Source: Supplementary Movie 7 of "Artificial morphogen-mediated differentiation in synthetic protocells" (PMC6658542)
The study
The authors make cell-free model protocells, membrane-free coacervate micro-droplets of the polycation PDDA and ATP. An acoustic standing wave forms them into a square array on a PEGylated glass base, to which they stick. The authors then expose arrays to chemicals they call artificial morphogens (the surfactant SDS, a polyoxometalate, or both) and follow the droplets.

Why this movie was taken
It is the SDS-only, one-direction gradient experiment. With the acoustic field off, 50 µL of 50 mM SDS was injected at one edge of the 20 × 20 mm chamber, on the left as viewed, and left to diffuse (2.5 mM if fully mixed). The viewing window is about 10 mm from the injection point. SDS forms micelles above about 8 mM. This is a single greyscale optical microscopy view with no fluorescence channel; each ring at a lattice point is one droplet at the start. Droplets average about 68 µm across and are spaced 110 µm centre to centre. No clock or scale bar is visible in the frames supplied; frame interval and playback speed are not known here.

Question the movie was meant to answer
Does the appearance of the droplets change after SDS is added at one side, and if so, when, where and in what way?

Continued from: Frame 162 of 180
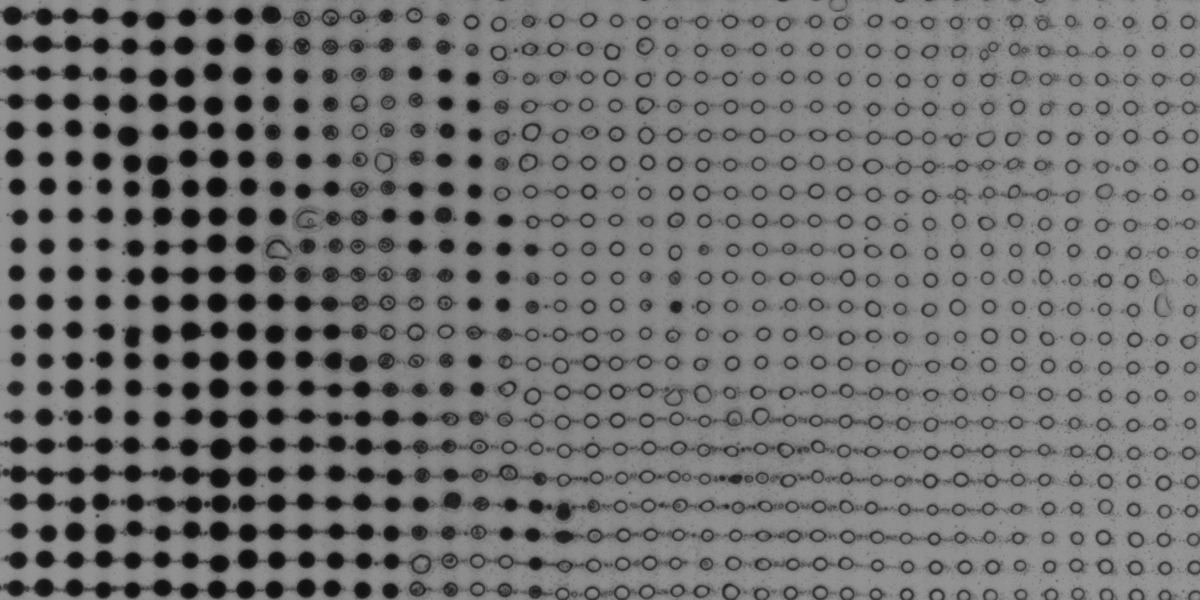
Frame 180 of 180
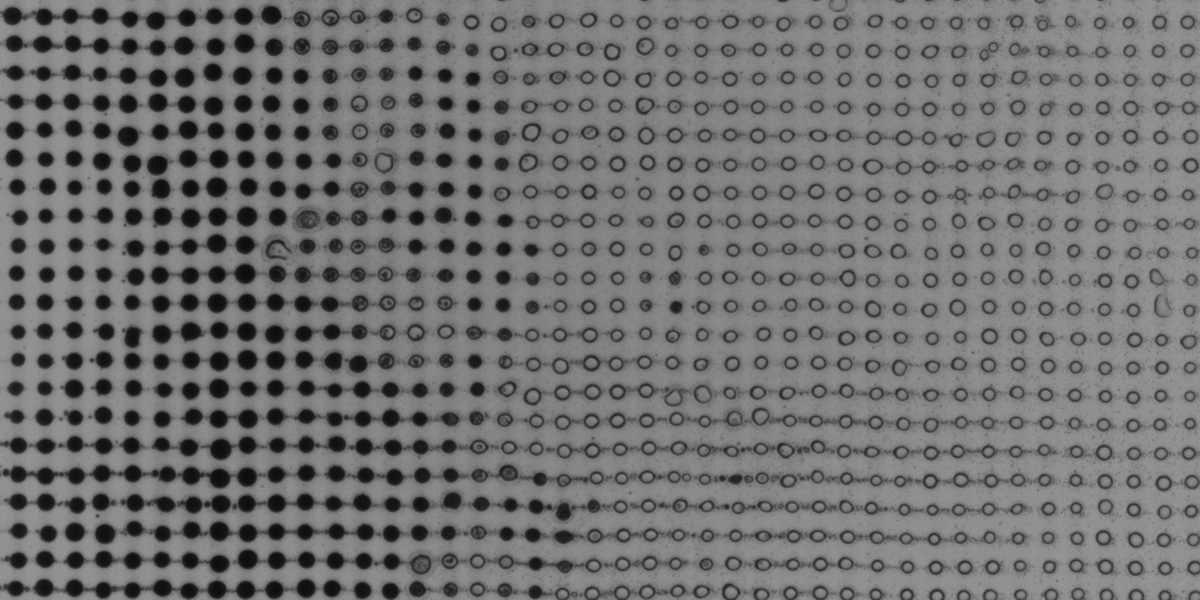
SDS reaches the conversion threshold in one of the protocells that had seemed most resistant. One of the two large irregular droplets, in about the eleventh column, stays clear for roughly half this interval, then clouds into a grainy grey body with a darker middle within about ten frames. Its fringe of fine particles was present long before, so its surface was affected well ahead of its interior and its resistance was a delay. Its partner, close by and slightly nearer the source, stays mostly clear but gains a second dark speck, so thickness, composition or PDDA load probably sets each droplet's threshold. An irregular droplet in a lower row, about the fifteenth column, also turns from a clear ring to grainy grey.

Elsewhere the second conversion fills in droplet by droplet: several mottled droplets in the tenth column and at the lower-row front become darker or near-black.

The movie ends with a graded array, which the study names as ATP-depleted SDS/PDDA vesicles near the source, multicompartment vesicles in the middle and native coacervate beyond. The frames show the matching opaque, mottled and mostly clear bodies, but resolve neither membranes nor ATP. Bound SDS and slow transport probably maintain this pattern, and since droplets are still converting it is not a steady state.

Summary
Each protocell is a liquid droplet held together by ion pairing between PDDA and ATP, with no membrane to exclude SDS. Dodecyl sulfate probably displaces ATP, producing a dense, light-scattering PDDA–surfactant phase. The study names the products as ATP-depleted SDS/PDDA vesicles near the source, multicompartment vesicles in the middle and native coacervate beyond; other work also reports SDS-driven droplet-to-vesicle conversion (PMC9910039).

The array is clear at frame 1. A wave of rim fading crosses it first, reaching the far edge by about frame 29. By frame 15 droplets nearest the source are dark grey, and by frame 29 fainter clouding passes the midline in the middle and lower rows. It peaks near frames 42–47, then resolves: smooth haze coarsens into mottled compartments and, in larger droplets, into a few specks or clear rings. A slower conversion follows. Near-black droplets fill about six columns by frame 47, seven by frame 70, and by frame 180 about nine to twelve in most upper and middle rows and fourteen or more in the lowest rows. Small droplets often convert first. Beside the source, middle-row droplets pale and swell until about frames 93–105, then contract and darken.

Most lattice positions hold, so the pattern comes from local conversion. Droplets are still converting at the end.

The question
Yes. Droplets change from clear rings to turbid and then near-black bodies, first on the injection side by frame 15, with fainter clouding past the midline by frame 29. Mid-array clouding turns to mottle or clears by frames 70–93, while near-black conversion keeps advancing to frame 180. Most of the far half stays clear inside, but it is not untouched: rims fade by about a tenth or more and some droplets bulge.

The movie clearly answers when (in frames), where and how appearance changes. It answers only partly why. The direction fits SDS arriving from the source, but no untreated array is shown, and local SDS, ATP and membranes are not measured. Without a frame interval the order is known but not the rates.

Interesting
1. Early clouding resolves across mid-array (frames 47–93). The haze-to-mottle-to-speck sequence shows coarsening directly; droplets left without specks suggest some domains also redissolved after a brief first dose. Confidence is high for coarsening, moderate for a transient dose. Pulsing SDS, washing it out and tracking labelled surfactant and ATP would separate these.

2. Conversion does not strictly follow distance. At frame 180, small droplets in columns 16–18 are near-black while larger ones nearer the source remain clear or mottled. Within groups of neighbouring columns, smaller starting size goes with darker droplets. The first columns also hold smaller droplets than columns 7–10, so size adds to the effect of distance. PDDA load and cooperative binding may set a threshold. Large irregular droplets gather a fringe of fine particles long before one converts, so surface and interior may have different thresholds. Uniform SDS on droplets of graded size, with and without a prior pulse, would test this.

3. Droplets beside the source swell and pale, then compact: in the first-column middle rows, from about 53 µm across to 80 µm and back to 60 µm. Temporary SDS excess may over-charge and loosen the complex, or vesicles may inflate and deflate osmotically. Confidence is high for the size change and low for the cause. Raising then lowering SDS while measuring volume, charge and retained PDDA would test it.

